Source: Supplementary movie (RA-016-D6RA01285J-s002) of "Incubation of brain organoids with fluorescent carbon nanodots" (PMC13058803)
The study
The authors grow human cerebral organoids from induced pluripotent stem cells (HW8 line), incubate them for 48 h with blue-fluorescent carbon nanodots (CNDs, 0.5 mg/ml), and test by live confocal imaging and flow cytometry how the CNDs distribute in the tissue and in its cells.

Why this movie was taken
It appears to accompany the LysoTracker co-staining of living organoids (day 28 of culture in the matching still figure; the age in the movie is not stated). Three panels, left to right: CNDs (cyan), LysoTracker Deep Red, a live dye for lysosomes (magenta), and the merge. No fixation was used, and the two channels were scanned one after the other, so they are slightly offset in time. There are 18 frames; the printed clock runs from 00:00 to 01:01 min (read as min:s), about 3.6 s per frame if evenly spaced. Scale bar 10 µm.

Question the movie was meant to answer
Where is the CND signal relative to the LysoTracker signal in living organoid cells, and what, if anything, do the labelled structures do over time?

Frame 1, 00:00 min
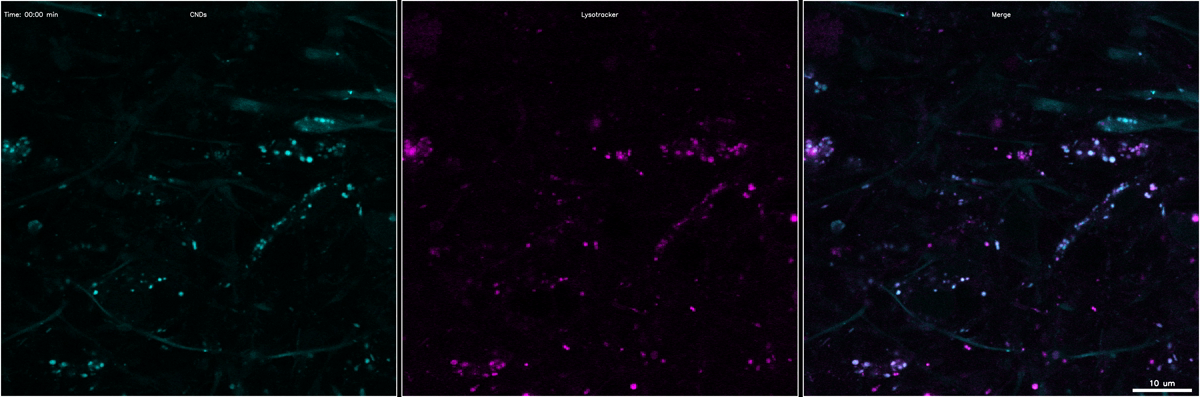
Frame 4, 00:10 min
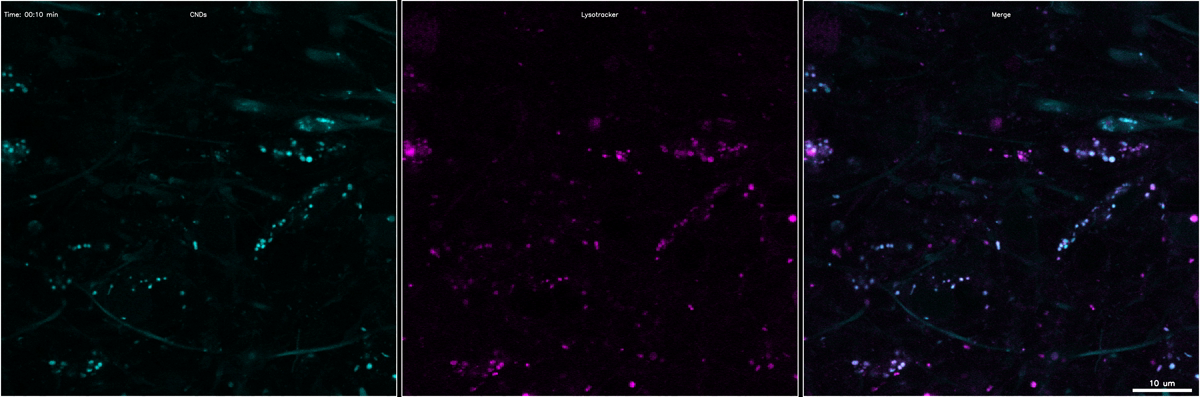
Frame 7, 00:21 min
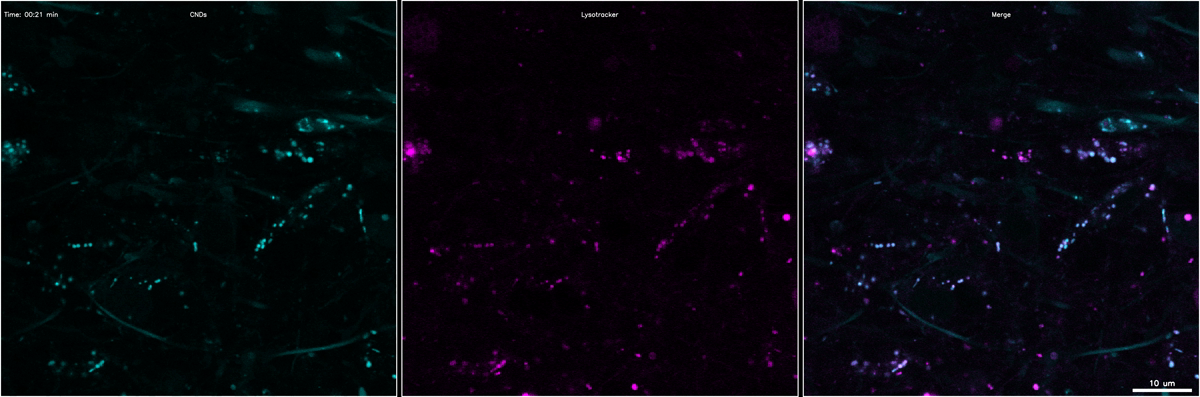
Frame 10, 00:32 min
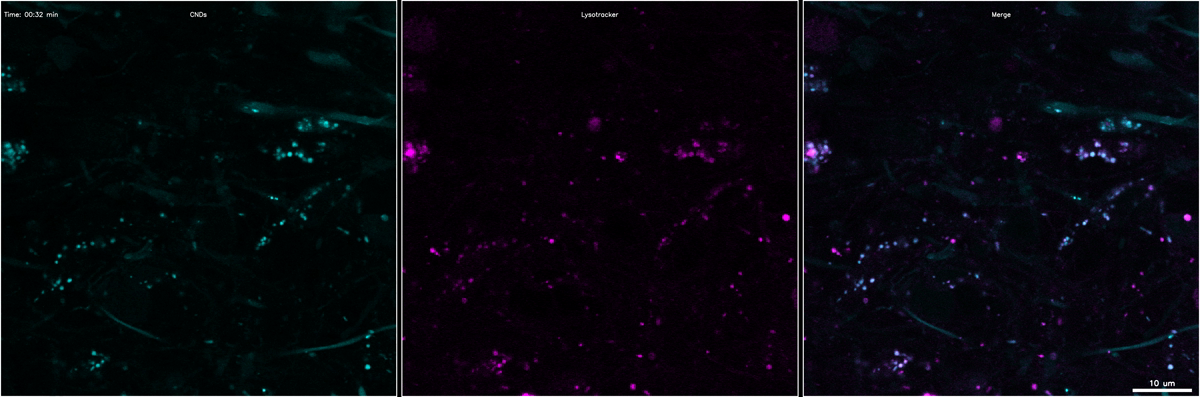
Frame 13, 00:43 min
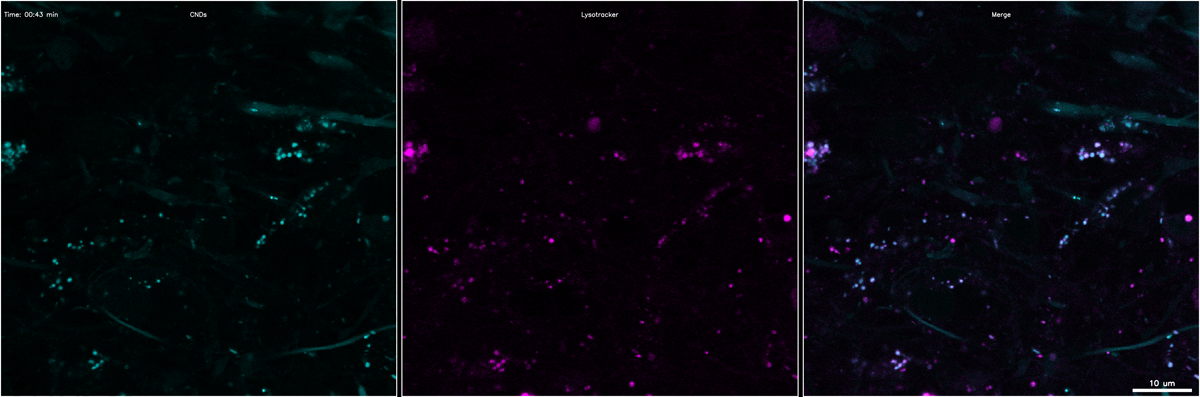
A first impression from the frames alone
Diffuse CND-channel glow and LysoTracker-poor CND vesicles tend to occur together. Seen: three separate glowing structures hold bright CND puncta with little LysoTracker: the spindle cell, the long neighbouring cell and the fibre under the parked pair. The non-glowing cluster just beside them and the long vesicle row carry mostly double-labelled vesicles. The notes treat glow and missing LysoTracker as separate puzzles. Known: a damaged endosome or lysosome loses its pH gradient and can release small cargo into the cytosol. Inference: one cause, membrane leakage in a subset of cells, could produce both features. A sick cell with a leaky plasma membrane, a cell type with strong blue autofluorescence, or local failure of LysoTracker loading would also fit. A vesicle at the tip of another glowing body looks double-labelled, so the association is not absolute.

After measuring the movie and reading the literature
Brightly glowing cells hold dot-filled, LysoTracker-poor vesicles
In this one-minute movie, three of the four structures that glow most strongly in the carbon-dot channel carry bright vesicles with roughly a third or less of the usual LysoTracker signal, but LysoTracker-poor vesicles also occur without glow, and the cause was not tested.

No test of the cause can be run on this movie: it has no damage marker, viability dye, pH reading or CND-free partner. What can be checked is the association, and it holds in 3 of 4 strongly glowing structures, all in one corner of one field and chosen after looking. Two of 8 groups without strong glow are also LysoTracker-poor.

The clearest case is the spindle-shaped cell. Its bright carbon-nanodot (CND) vesicles hold little LysoTracker, while a dark-bodied cluster about 3 µm away is double-labelled. Median log2(LT/CND) is -1.97 against -0.39, about threefold, at similar CND brightness (110 and 124), and the difference appears in all 18 frames. The long glowing cell (-1.74) and upper-right process (-2.93, only 8 detections) agree; a top-right cell is intermediate (-1.24). The parked pair has almost no LysoTracker (-4.17), but its fibre glows weakly.

Glow does not manufacture the low ratio: double-labelled vesicles pasted into the glowing cell still read as double (-0.60, against -0.52 in the dark), and allowing 6 px of movement between scans leaves the contrast.

Much speaks against a general rule. Across 18 structures rho is -0.32, p=0.19. CND-bright puncta show no graded trend. Low LysoTracker is frequent only in the strongest glow (59%, against 0-18%), a bin dominated by the spindle. A weakly glowing body carries an LT-rich vesicle, and an upper-left cluster in dark surroundings is LT-poor.

Leakage is untested. The vesicles remain bright, the spindle keeps some LysoTracker, and its ratio shifts only slightly in 61 s. Streaks along the long process look like moving vesicles, which argues weakly against a dead cell. CND-free organoids are dimmer at constant settings, so autofluorescence alone is unlikely, but pigment in single dots is possible.

The source paper describes both halves separately, and Fig. 6 has cyan-only groups outside glowing cells. Its Fig. S10 was unavailable. Earlier work reports minor cytoplasmic CND signal with preserved lysosomal function and LysoTracker-negative lysosomal vesicles as normal in axons. Imaging alone often cannot separate cytosolic from vesicular particles.

My reading, as inference: cells differ in CND load and endolysosomal state, and several heavily labelled ones here have LysoTracker-poor vesicles. A shared leak stays possible at about 12%. What remains new is only this co-occurrence. Galectin-3, a viability dye and CND-free organoids with LysoTracker would decide.

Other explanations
1. Leaky endosomes or lysosomes giving both features (the first reader's idea): about 12%. For: it would join glow and low LT in one cell, in 3 of 4 strongly glowing structures. Against: vesicles keep bright CND; LT is reduced rather than absent in the spindle; no clear change over 61 s; LT-poor puncta without strong glow and a weakly glowing body with an LT-rich vesicle; the same group reports preserved lysosomal function in cultured cells. Partial or earlier leakage is not excluded.

2. Sick cell with a leaky plasma membrane: about 12%. For: the authors say CNDs diffuse through permeabilised membranes. Against, weakly: spindle vesicles rearrange (correlation 0.87 to 0.44 over 8 frames, a check, partly plane drift), and bright streaks at different places along the long process look like moving vesicles. No viability dye.

3. Blue autofluorescence of one cell type or pigment: about 12%. For: controls contain some blue bodies and dots. Against: control signal is much dimmer at constant settings. Those controls are other organoids, so pigment in individual dots stays possible.

4. Uneven LysoTracker loading: about 9%. Against: a strongly labelled cluster lies about 3 µm away.

5. Display, crosstalk, registration, motion or glow bias: about 5% as the whole cause. Glow bias and small motion were tested and came out negative. Motion between scans may still explain single-coloured streaks.

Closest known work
Nearest: PMC13058803 (source, opened). Same: diffuse soma CND signal and CND puncta without LysoTracker. Left as new: only their co-occurrence in 3 of 4 strongly glowing structures in this field.

PMC11780158 (opened by passages): same group, CNDs in MCF-7; mainly lysosomal, lesser cytoplasmic and nuclear signal, Pearson 0.57, lysosomal function maintained. Different: flat cancer cells; the passages read do not relate glow to low LT by cell.

PMC12776041 (preprint, opened by passages): LysoTracker-negative anterograde lysosomal vesicles in axons. Different: no CNDs, no diffuse cargo.

PMC9618187 (opened by passages): colocalisation pitfalls of LysoTracker with nanoparticles, including trafficking differences between individual cells. Different: silica in macrophages.

PMC13656738 (opened by passages): fluorescence imaging alone often cannot separate cytosolic from vesicular nanoparticles. Different: polystyrene and dextran in HeLa.

PMC7113624 (not opened, abstract): other carbon dots change brightness with pH, so CND brightness need not equal amount.

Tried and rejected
Continuous correlation of glow with ratio: negative for all detections (rho -0.20 to -0.38), about zero for CND-bright puncta, so the overall value largely reflects fibre texture detected as CND puncta. Ring background as glow measure: contaminated by halo in dense clusters; replaced by opened-image, low-percentile and per-structure measures, which still carry some halo. Structure-level correlation: not significant. Bleed-through: puncta-free LT rises only slightly with CND until the brightest bin, so it cannot be ruled out for the weak spindle LT signal. Glow-induced bias: rejected by injection. Arc-fibre dots not used as vesicles.

